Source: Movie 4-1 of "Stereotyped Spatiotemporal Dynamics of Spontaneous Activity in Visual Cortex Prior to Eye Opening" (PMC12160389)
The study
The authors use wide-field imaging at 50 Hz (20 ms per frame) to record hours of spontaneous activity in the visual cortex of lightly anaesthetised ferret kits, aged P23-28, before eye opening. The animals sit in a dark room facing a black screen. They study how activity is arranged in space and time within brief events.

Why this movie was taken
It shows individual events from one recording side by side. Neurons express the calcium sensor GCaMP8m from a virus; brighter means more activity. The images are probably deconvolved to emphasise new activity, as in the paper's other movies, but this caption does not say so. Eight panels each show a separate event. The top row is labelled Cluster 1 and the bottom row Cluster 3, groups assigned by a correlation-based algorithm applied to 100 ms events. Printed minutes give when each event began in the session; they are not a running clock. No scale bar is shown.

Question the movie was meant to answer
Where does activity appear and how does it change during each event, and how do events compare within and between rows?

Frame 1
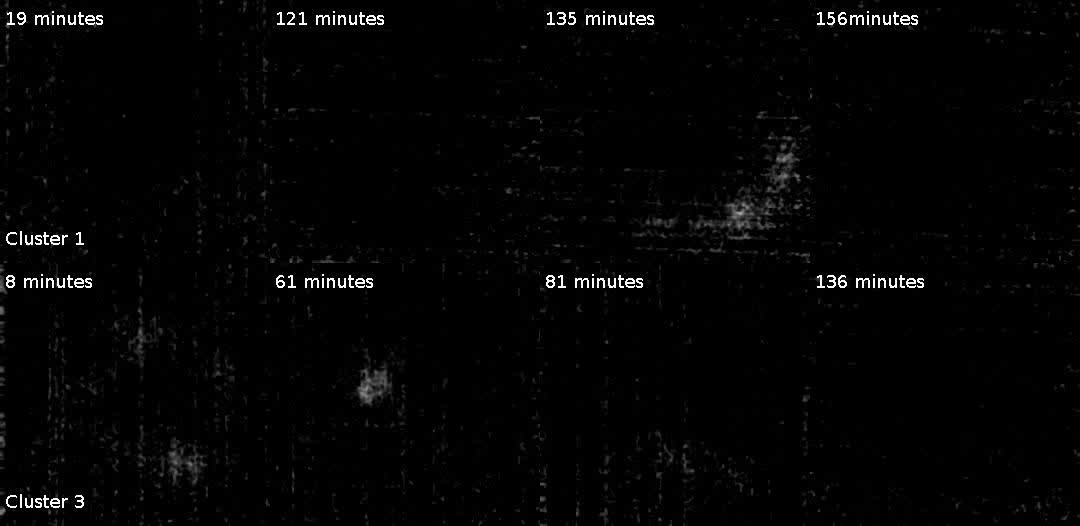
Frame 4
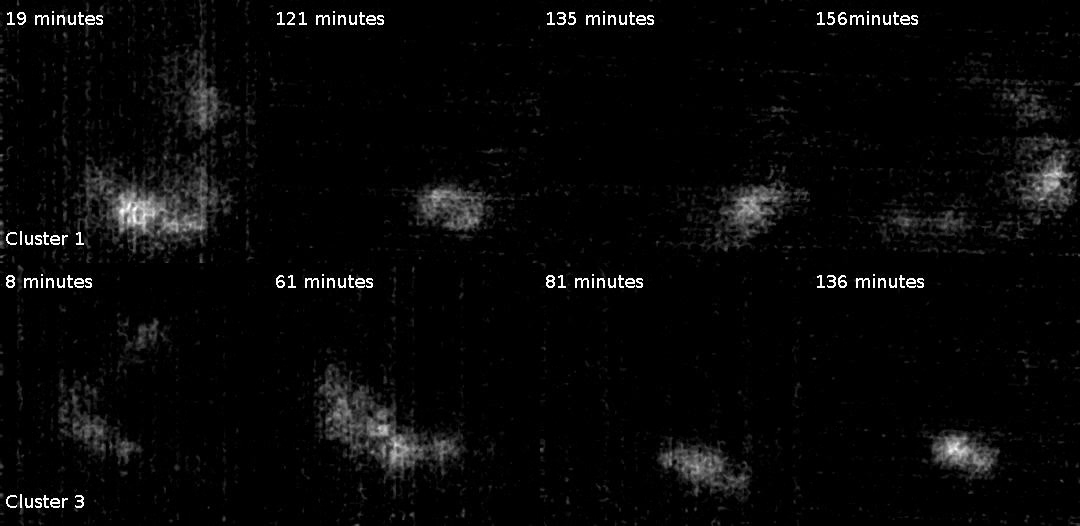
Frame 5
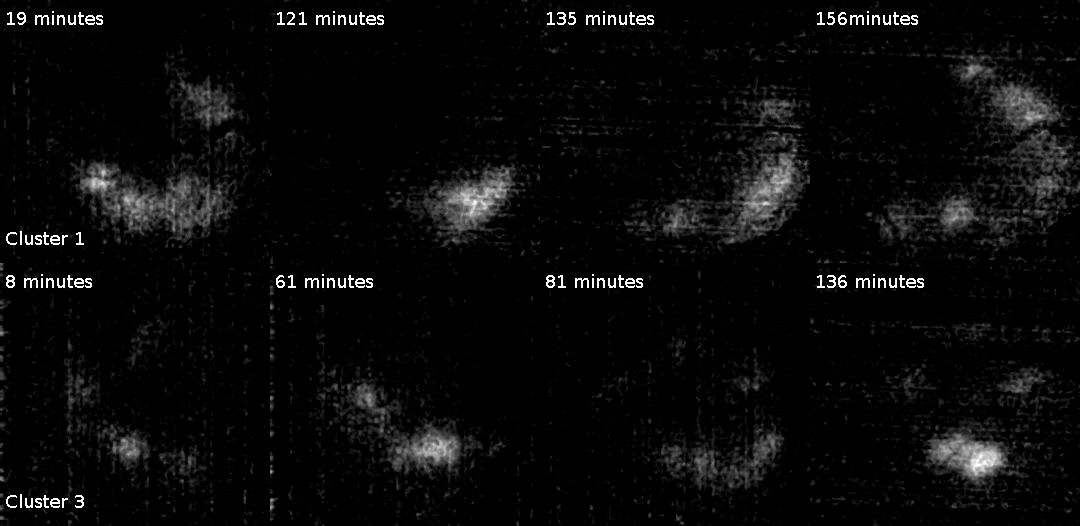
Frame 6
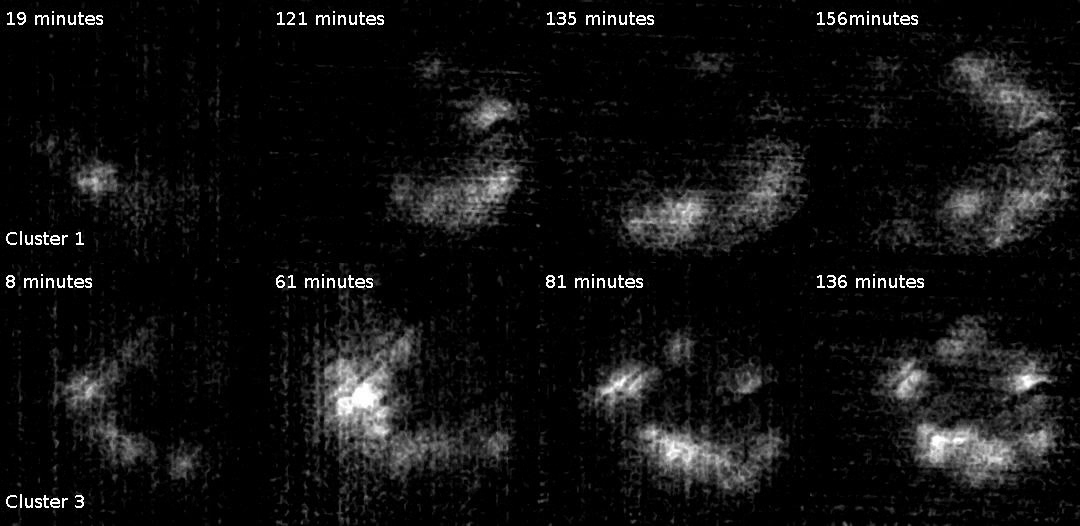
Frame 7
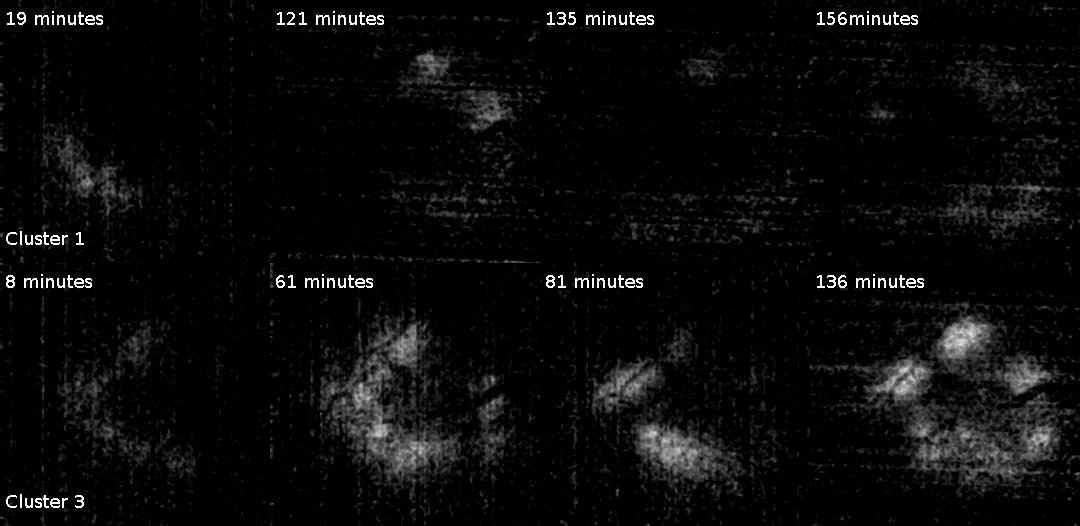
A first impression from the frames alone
Pre-onset foci go silent, then the same or nearby sites fire again later in the event. The frames show that the three events with clear firing at -40 ms later reuse that cortex, mostly away from the ignition site. At 8 minutes the two early foci (uppermost and lower) lie away from the main left-side band at 20 ms, yet a discrete lower focus reappears at about the same place at 60 ms and the uppermost site is weakly active at 20 and 60-80 ms. At 61 minutes the early patch lies close to the hotspot that peaks at 60 ms. At 135 minutes the early pair lies on the lower-right strip that the event later fills. According to the earlier notes, all were almost quiet at -20 ms. Inference: the early blip may be a failed or low-gain draft of the event that leaves those modules primed, or a shared input may arrive twice. The notes said only that the early firing does not grow directly into the event. Alternatives: these are simply the most excitable sites, or the deconvolution splits one slow rise into two pulses.

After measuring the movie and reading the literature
Early flickers fall on habitually used sites
In three of eight chosen bursts of activity in the young ferret visual cortex, spots that lit up 40 ms before the burst lit up again during it, but similar bursts without that early flicker use most of the same spots, so the movie cannot show that the flicker prepares them.

Two tests that would decide this, an all-event within-cluster shuffle and the raw fluorescence trace, cannot be run from these movies. What follows is from eight hand-picked, display-clipped events.

Early foci are real in 3 of 8 events: 36-86 grey levels at -40 ms, against a quiet-frame maximum of 16. In 3 of 3, the same cortex is active later. The account needs repair. At 135 minutes the brightest early focus is the ignition site itself and stays active: 71, 38, 68, 91 from -40 to 20 ms; only the strip's upper arm falls quiet and returns. At 61 minutes the patch adjoins the ignition area, dims to about a quarter and peaks at 60 ms. Only at 8 minutes do both foci lie apart from ignition and fall near silence, and the upper one is back by 0 ms.

Does the early flicker prepare these sites? The evidence is mixed and small. Against: the 61-minute patch fires at 60-80 ms in 3 of 3 other Cluster 3 events, two of which had nothing there before, and in 0 of 4 Cluster 1 events. The 8-minute sites fire harder in 3 of 3 other Cluster 3 events than in their own. The 135-minute strip is filled almost as fully at 156 minutes. For: the patch's own event ranks first of 4 in 2 of 3 cases, and the early-patch map matches its own later footprint best in the same two. With equal ranks, two or more firsts of three has chance 0.16. Priming is therefore unnecessary but not excluded. The simpler reading, inferred, is that these are modules the network's repeated sequences visit anyway.

The below-threshold frame before onset is built into the event definition. Deconvolution alone is an unlikely cause: in simulation, ramps, plateaus and broad pulses gave no dip, while two pulses did. Because the movie starts at -40 ms, a separate small event, the end of an earlier one, and, at 135 minutes, a slow start cut by threshold cannot be separated.

Movies 1-1 and 3-1 (5 events, 4 independent of this movie) show no clear early focus. All six source figures were viewed. Fig. 1D plots a similar early rise, gap and return without comment, and the paper reports that preceding frames predict motifs. The nearest other work opened concerns slow amplitude adaptation in mouse V1 and a limited module repertoire in ferret. I made six literature searches and found no paper on site re-firing across such a gap; that is limited to titles and abstracts. What is left as new is a description of three events, with the cause untested.

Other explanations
1) Failed draft that primes its modules, about 0.13. For: own event first of 4 in 2 of 3; re-firing about 100 ms later. Against: same-cluster events fire the sites without it; 8 min goes the other way (rank 4 of 4).
2) Shared input arriving twice, about 0.1. For: about 100 ms pairing at 61 min and the 8-min lower site. Against: return times of the sites run from 40 to 100 ms; input not recorded, untested.
3) Slow ignition cut by the threshold, about 0.13 over the set; the better reading for the 135-min main focus (71,38,68,91). Does not fit 8 min.
4) Deconvolution splitting one slow rise, about 0.02. In simulated prior-frame subtraction (gamma 0.89; sensor kinetics assumed by me) a ramp, a plateau and broad single pulses gave no dip; two pulses did.
5) Noise or stripes, about 0.02 for the main foci (36-86 against noise max 16). Stripes do add to the left tail of the 135-min strip (visual).

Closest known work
Nearest: PMC12160389 (source, opened). Same recordings; stereotyped module sequences, predictive preceding frames and one plotted early rise. Left as new: only the per-event description that early foci in 3 events overlap sites used later, with no tested cause.
PMC7963484 (opened, passages): mouse V1 event amplitude correlates (r=0.44) with preceding activity over up to 300 s; concerns amplitude, not site, and is far slower.
PMC11109213 (opened, passages): ferret before eye opening, uniform optogenetic drive gives a limited set of modular patterns (dimensionality about 11); does not test re-firing.
PMC3704672, PMC4673430 (not opened, abstracts): culture neurons firing before network bursts; different preparation.

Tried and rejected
Not runnable: raw dF/F, all-event shuffle, frames before -40 ms. Whole-field correlations were set aside for local discs and patches because stripes bias them; for the record, at 135 min the early map correlated best with its own event (0.67 against at most 0.56) and at 61 min likewise (0.52 against at most 0.44), at 8 min not (0.33 against up to 0.58). Random placement null: own event 99th, 92nd and 83rd percentile (135, 61, 8 min); other events reach 98-100th, so high reuse is not unique. Movies 1-1 and 3-1: no clear early focus. Panels were not registered to each other; small shifts would blur cross-event comparison and favour the own event. Clipping and display scaling limit amplitude comparison.

